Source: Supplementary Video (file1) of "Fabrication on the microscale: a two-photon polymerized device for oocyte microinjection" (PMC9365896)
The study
The authors design and print, by two-photon polymerization, a tiny device for holding mouse oocytes during microinjection, and compare working in it with standard practice, which uses a holding pipette and an injection pipette on two micromanipulators. Single oocytes are loaded into Pods (725 × 250 × 250 µm), and up to three Pods are docked side by side in a Garage (1500 × 450 × 310 µm).

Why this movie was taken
It belongs to the test of injecting multiple oocytes in the device. Transmitted-light view, no fluorescent marker; the yellowish blocks are the printed device. Each Pod has an oocyte support cup in a chamber and an injection pipette channel; the injection pipette is at the right. The stage is moved by hand, so the field can shift. Oocytes are from CBAF1 mice; probably unfertilized, but the caption does not say. No clock or scale bar is visible in the frames seen, and playback speed is not stated.

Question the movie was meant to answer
How does microinjection proceed when several oocytes are housed in this device and only an injection pipette is used?

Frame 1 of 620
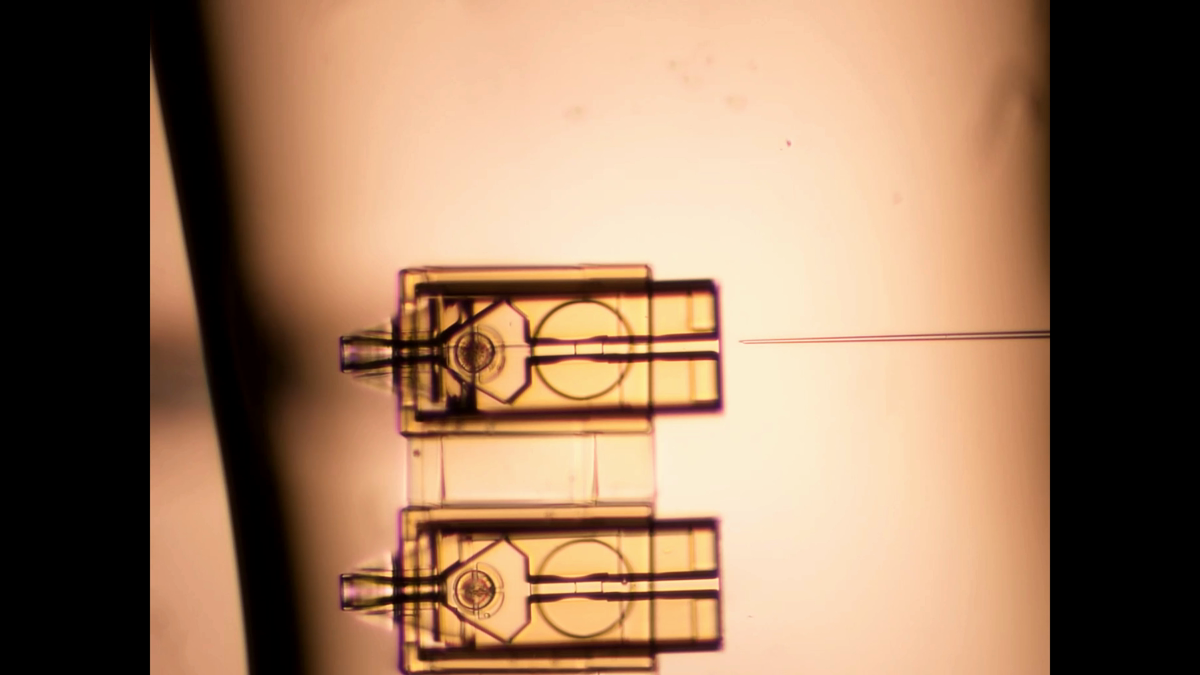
Each printed Pod holds a single mouse oocyte, a large cell bounded by a plasma membrane (the oolemma) over an actin-rich cortex and enclosed in a tough glycoprotein coat, the zona pellucida. In other work, a blunt push first dents both layers, because the zona deforms elastically and the oolemma stretches well before it breaks; once pierced, the oocyte survives only if its membrane reseals, a calcium-dependent process. A holding pipette normally resists that push by suction. Here the support cup behind the oocyte should take the load passively while the channel guides the needle, so the test is whether a free-sitting oocyte stays put, is penetrated and keeps its integrity when the needle withdraws.

At the start, neither oocyte in view has been touched. The needle tip waits in the medium just outside the mouth of the upper Pod's channel, nearly in line with it. Both oocytes look round and dense in their cups, their granular cytoplasm making the contrast, with no visible indentation or collapse. The rings around them probably include the zona, though the cup rims overlap it. Polar bodies and spindles cannot be resolved, so maturity and fertilization status remain open. Any third Pod lies outside this view.

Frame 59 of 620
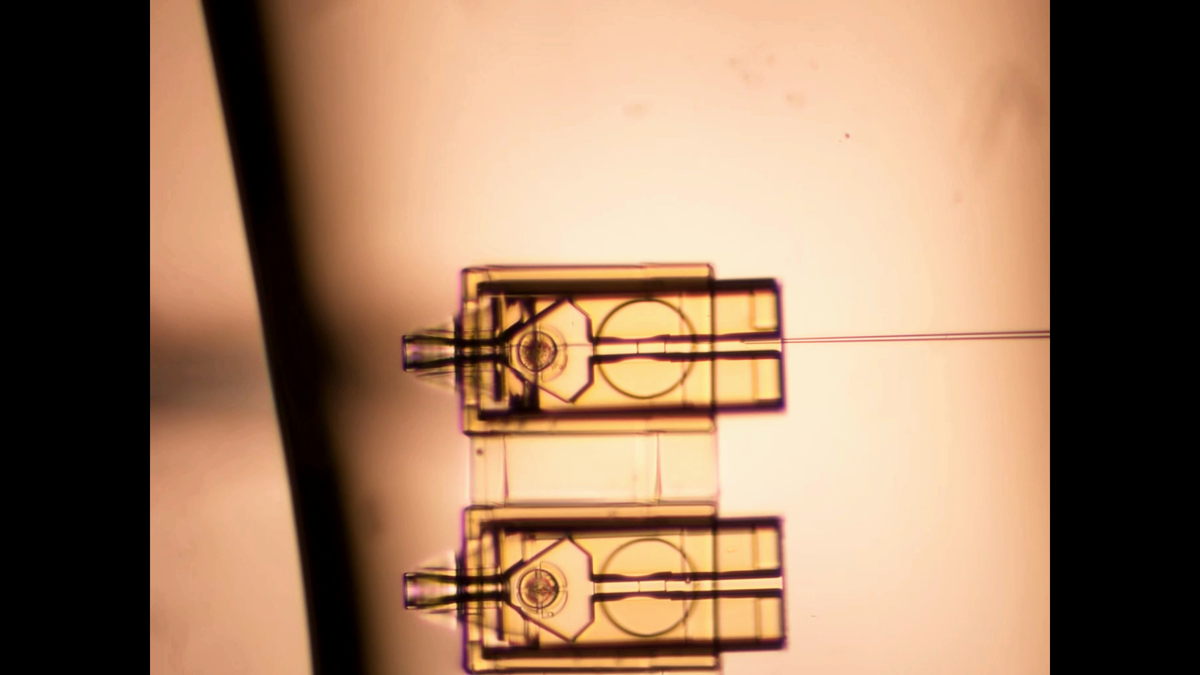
The upper oocyte is being carried toward the needle and has stayed in its cup without suction. Nothing changes for most of the interval; then, between the last two sampled moments, both Pods move together toward the needle, whose tip hardly moves in the view, so the stage is making the approach. The tip now lies just inside the upper Pod's channel, close to one wall and still several oocyte diameters from the cell.

Each oocyte keeps its position relative to its cup, with no visible rolling or flattening. This is only a mild test of retention: specks outside the device shift by about the same amount, so dish and medium probably travel together, leaving little flow or shear across the zona. The oocyte's weight and the cup walls probably suffice here. Resistance to a needle's push remains untested, as zona and oolemma have not been touched.

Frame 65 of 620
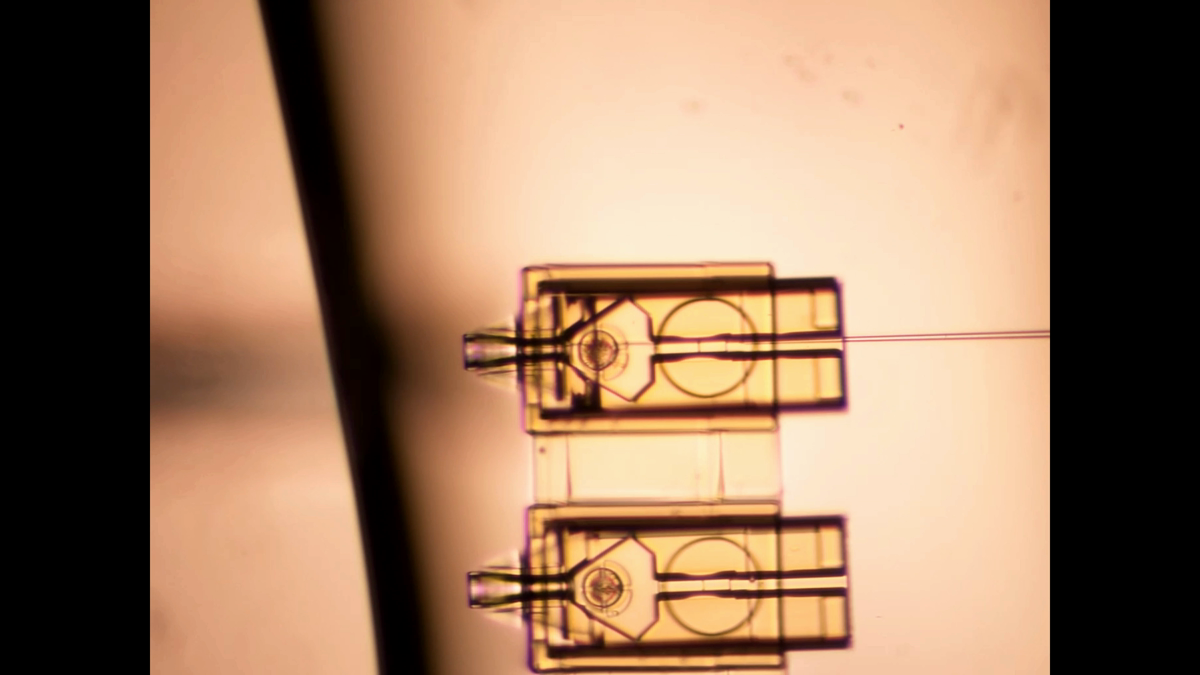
The upper oocyte is being brought closer to the needle but has not yet been touched. Both Pods travel toward a nearly stationary needle, slowly at first and then faster and faster, and they are still moving at the end, an uneven rhythm that fits a hand-moved stage. The needle now lies deeper in the channel, its tip still about three oocyte diameters from the zona pellucida.

Both oocytes keep their place in the cups through this acceleration, and neither visibly rolls, flattens or lags behind its Pod. This supports passive retention a little more strongly than the previous shift, because a quick start would be likely to jostle a loosely seated cell through its own inertia or a brief movement of medium. With no contact, there is no sign yet that the oolemma or the cortex beneath it has been loaded, and resistance to a needle's push is still untested.

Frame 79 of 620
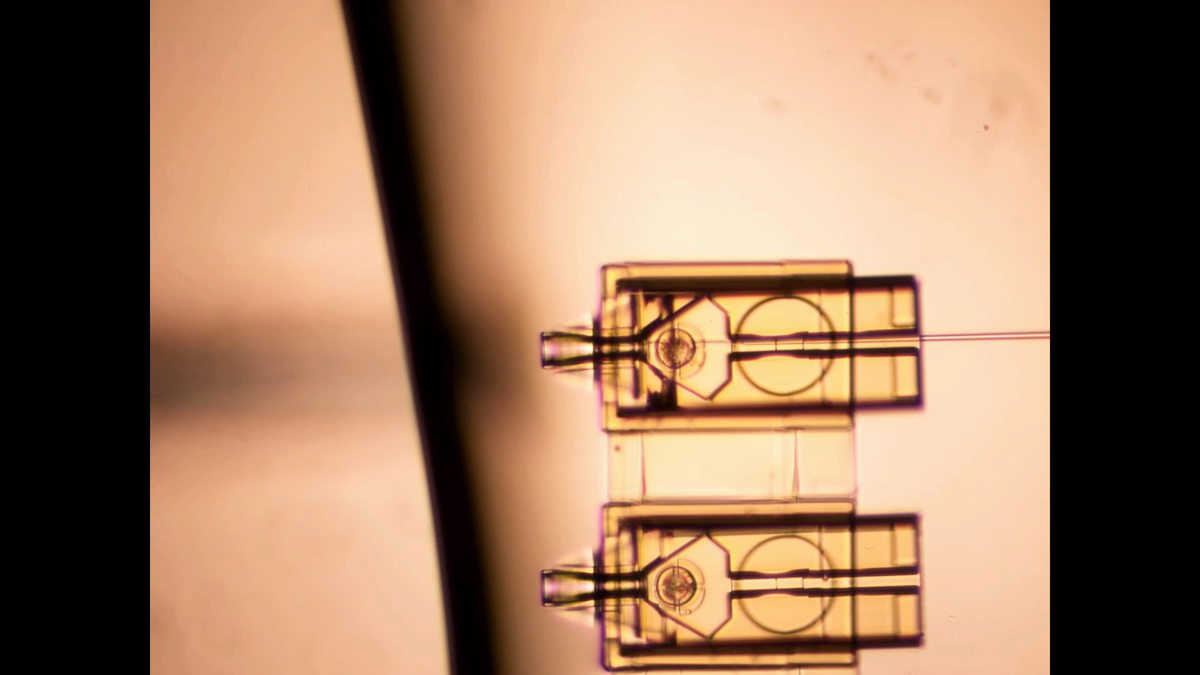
The upper oocyte remains untouched, and both oocytes hold their seats through a longer shift. The Pods move about two oocyte diameters in the needle's direction, fastest at first and nearly stopped by the end. They also turn very slightly, as do the dish edge and loose specks, so the whole dish has probably been nudged. Neither oocyte visibly rolls or lags, and the granular cytoplasm stays compact. Passive seating thus also copes with a small turn, though surrounding medium turning with the dish would keep shear on the zona low.

The needle tip has reached the inner end of the channel, just short of the chamber and a little over one oocyte diameter (about 90 µm, taking the Pod's length as scale) from the cell. A faint line crosses the upper chamber at nearly the needle's level, but it was there before the needle entered the Pod and it travels with the Pod, so it belongs to the printed device. Neither zona nor oolemma shows a dent, as expected with the tip still this far away.

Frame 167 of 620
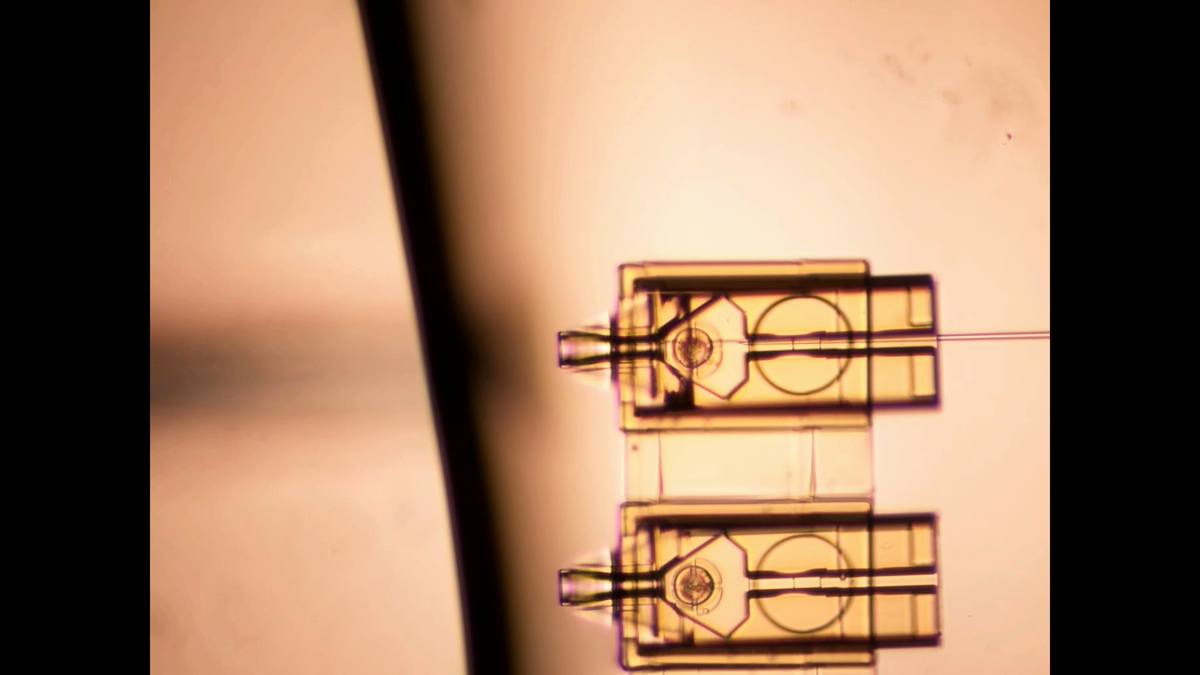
The needle tip enters the upper chamber and stops short of the oocyte, which keeps its shape and seat. Both Pods advance by a little over half an oocyte diameter, pause, drift back by about a quarter and barely creep forward again, ending about half a diameter farther on. At the closest point the tip lies roughly 45 µm from the cell's outline, and at the end about 54 µm, or about 0.7 of an oocyte diameter, probably while the operator adjusts alignment.

The oocyte does not move in its cup during the advance or the retreat and behaves like the untouched lower one. That is what a clear gap predicts: a transparent zona pellucida extends some way beyond the dark outline of the cell, but even allowing for it the tip has not reached the coat. The tip is slightly off the middle of the cell, by about 10 µm, so a later push would load the zona nearly head-on. The cup's resistance is still untested.

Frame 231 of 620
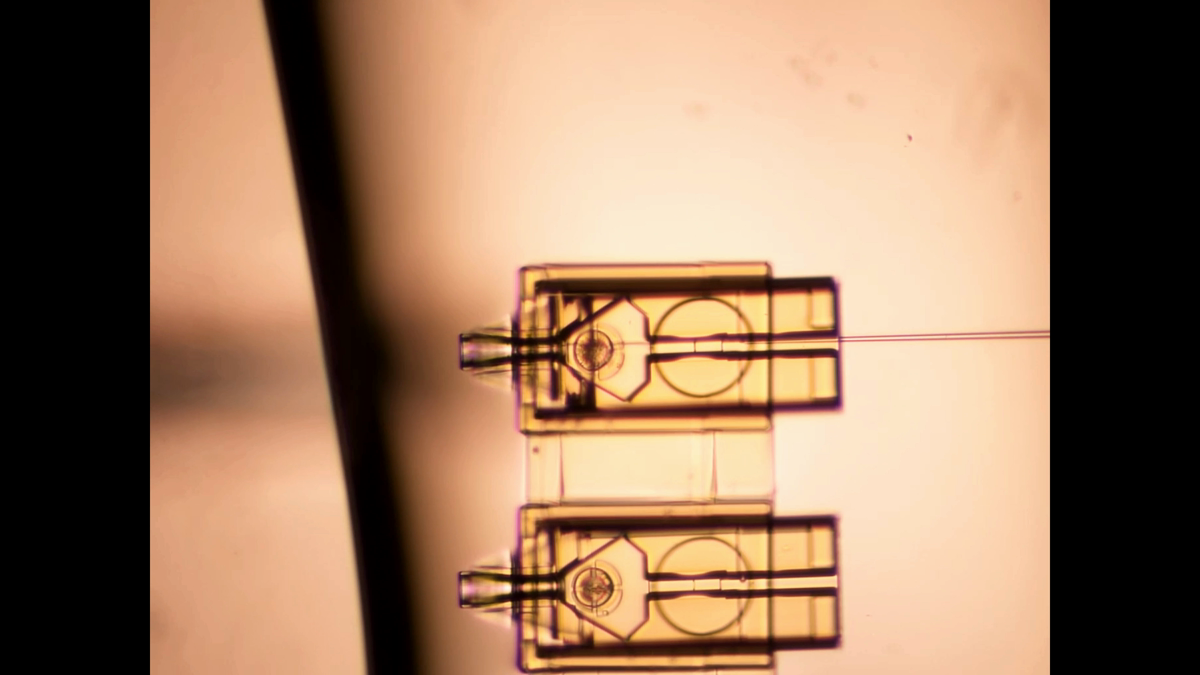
The needle now pushes on the first oocyte, and the support cup takes the load. As the Pod advances almost one oocyte diameter, the tip meets the cell's transparent coat: the oocyte begins to slide back into its cup while the tip is still about 15–20 µm from its dark outline, so the force first passes through the zona pellucida and any space beneath it. The push is held at about 6–7 µm of displacement, then increased until the cell sits about 13 µm deeper. Its needle-facing outline darkens and loses its smooth curve as oolemma and cortex are bent against the tip. The untouched lower oocyte shows no such shift, so this is a response of the cell and not of the dish.

At the deepest point the tip lies about 10 µm beyond the cell's outline as seen from above. That could be a deep dent or a shallow entry; no hole and no delivered material can be seen. When the Pod then backs away by about three and a half diameters, the oocyte springs most of the way back as soon as the tip leaves it, within about 2 µm of its resting place, and is not dragged along. Such quick recoil is what an elastic zona and cortex would give. The cytoplasm stays compact, with no leakage or collapse, so any puncture has probably resealed.

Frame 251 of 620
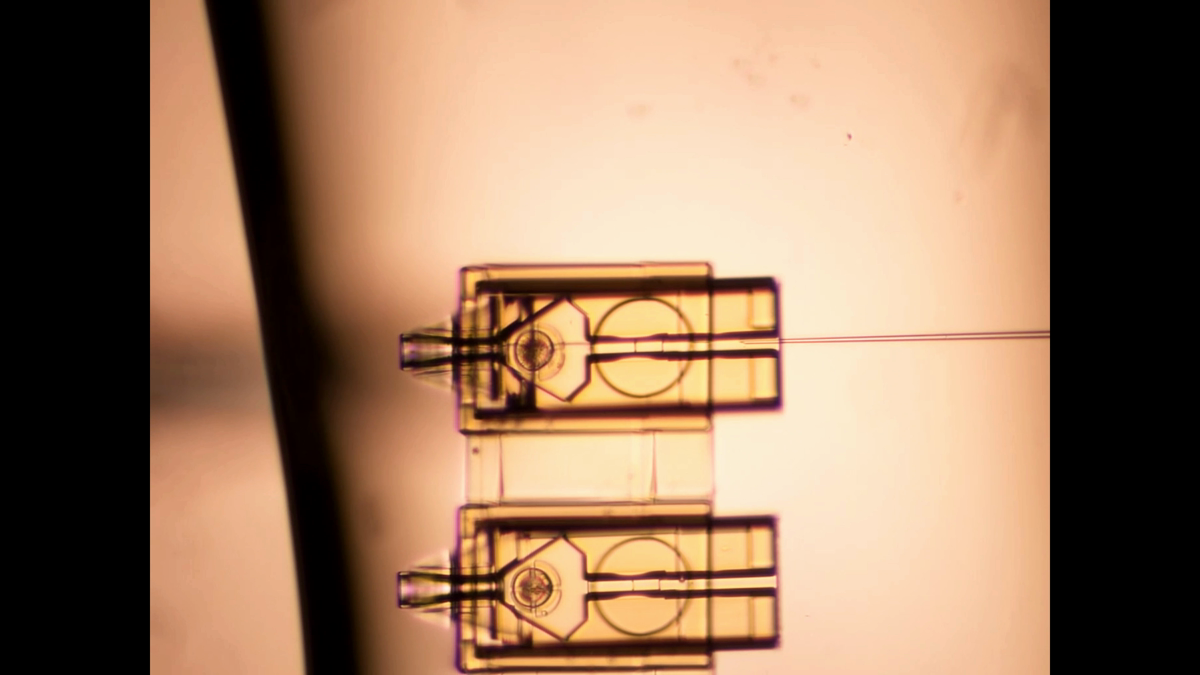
The first oocyte is settling after its push, seated and round, while its Pod retreats a further one and a half oocyte diameters from the needle. The retreat comes as an early movement, a near pause and a second movement, and the untouched lower oocyte follows the same path, so dish movement carries both cells. Across this stop-start travel no tether or dent points from the upper oolemma toward the channel, and the granular cytoplasm stays compact.

The fine dark line in the outer part of the channel is the needle tip, which holds its place in the view while the Pod slides away and now lies between four and five oocyte diameters from the cell. The oocyte is back within about a micrometre or two of its resting position, as expected if the zona and cortex were strained elastically and no strand holds the cell to the glass. There is no visible swelling or leakage. This fits a resealed hole or an oolemma that was only dented; the appearance cannot tell them apart.

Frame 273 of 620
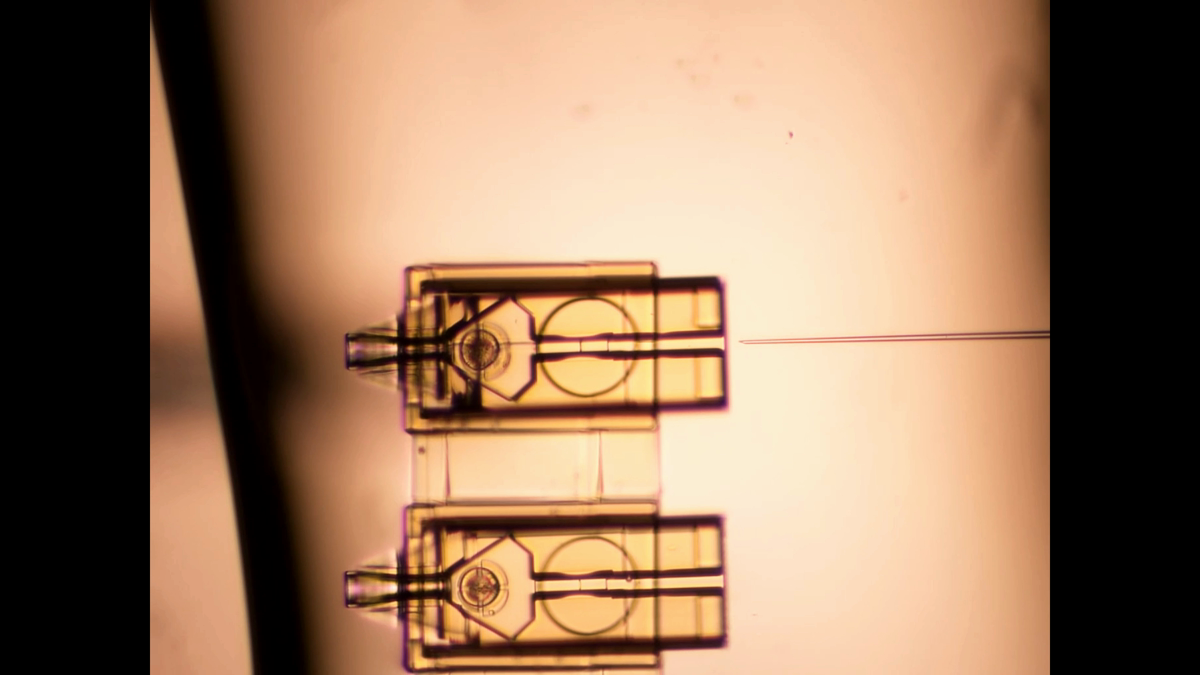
The first oocyte is now fully clear of the needle, staying round and seated as its Pod backs off about another one and a half oocyte diameters, in an early move, a long near-pause and a final step. The tip, almost stationary in the view, comes out of the channel into open medium, about six diameters from the cell. The untouched lower oocyte again makes the same journey.

The cell has returned to its original place in the cup, so the needle's push left no measurable displacement, and its granular texture looks as it did at the start, with no sign that it was rolled. The cup has therefore supported this oocyte through a push of about 13 µm without suction and without losing or turning it. Whether the oolemma was pierced remains open. If it was, the membrane has probably resealed, since the cytoplasm remains compact, without visible swelling, leakage or collapse. If not, this is an oocyte that was dented and released. Later lysis cannot be excluded.

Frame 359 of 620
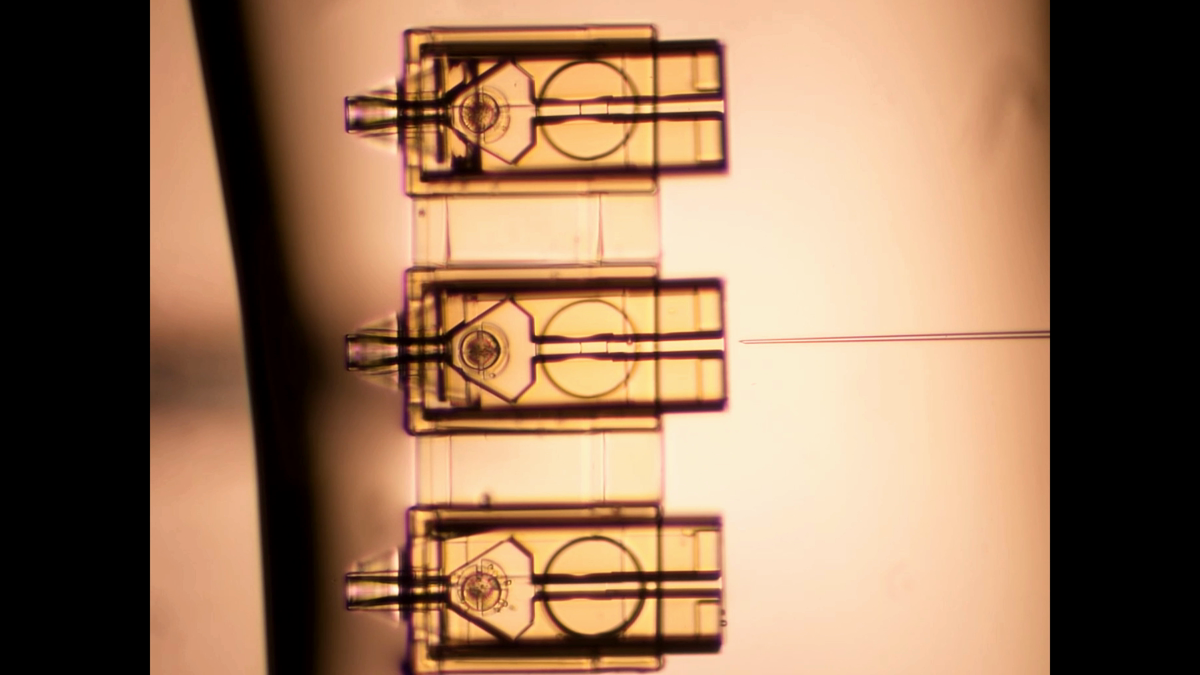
The second oocyte is now next in line for injection, and a third comes into view, so all three Pods hold a cell. After a short wait, the whole set slides sideways by one Pod spacing, about six oocyte diameters, fast at first and then creeping to a halt with the needle tip just outside the middle channel. No oocyte has to be released or recaptured for the switch. All those visible stay seated through this crosswise move, though medium moving with the dish probably spares the zona much shear.

The first oocyte remains round, with compact cytoplasm. If it was punctured, its membrane still appears sealed, but moving on does not prove that injection happened. The faint line still beside it, with the needle at another Pod, supports its being a device feature.

The third oocyte looks paler, with small rounded bodies around it. They may be leftover cumulus cells, droplets or debris; its condition cannot be judged from this.

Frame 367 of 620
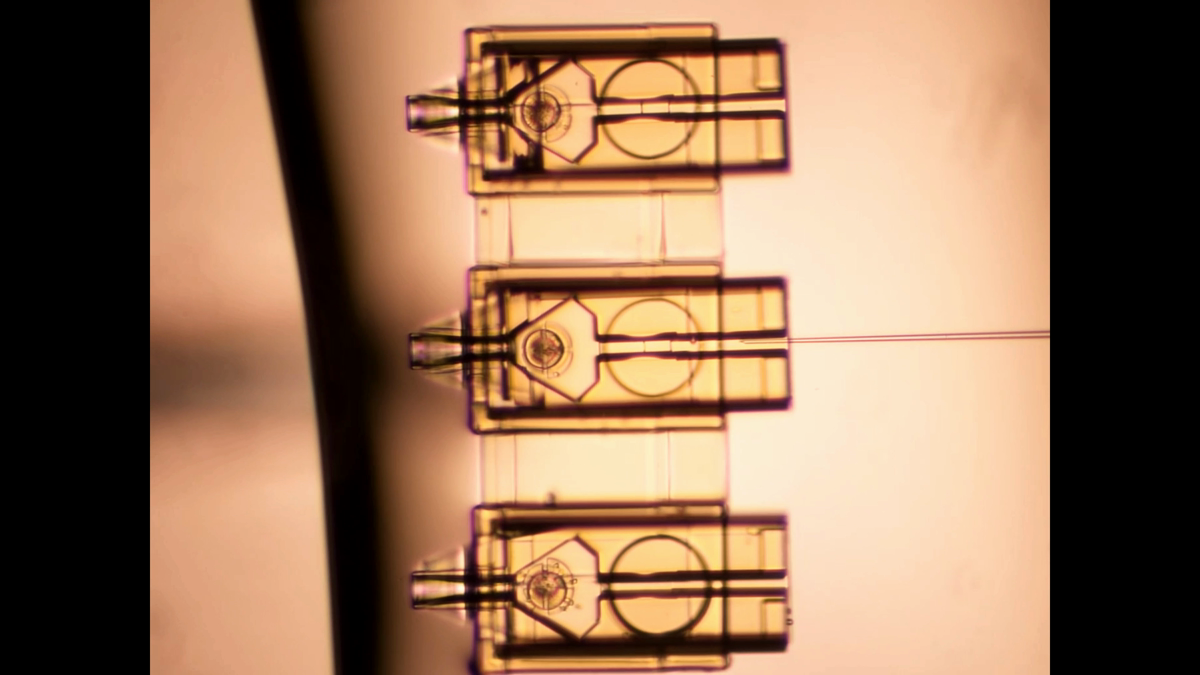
The second oocyte is now being brought toward its needle but has not been reached. All three Pods travel together about one and a half oocyte diameters toward a nearly stationary tip, gathering speed as they go and still moving at the end. The tip has entered the middle channel near one wall and still lies roughly four diameters from the zona pellucida.

This oocyte rides in its cup without visible rolling, lagging or flattening, and its granular cytoplasm stays compact, as expected before contact loads the zona and cortex. The straight, cross-like marks over it keep the Pod's orientation and are partly repeated in neighbouring Pods, so they are probably cup or print features rather than cleavage furrows. A tiny round body at the edge of its surrounding ring could be a polar body or debris; its position relative to the zona is too unclear to judge maturity.

The first oocyte remains round, with no sign of delayed lysis.

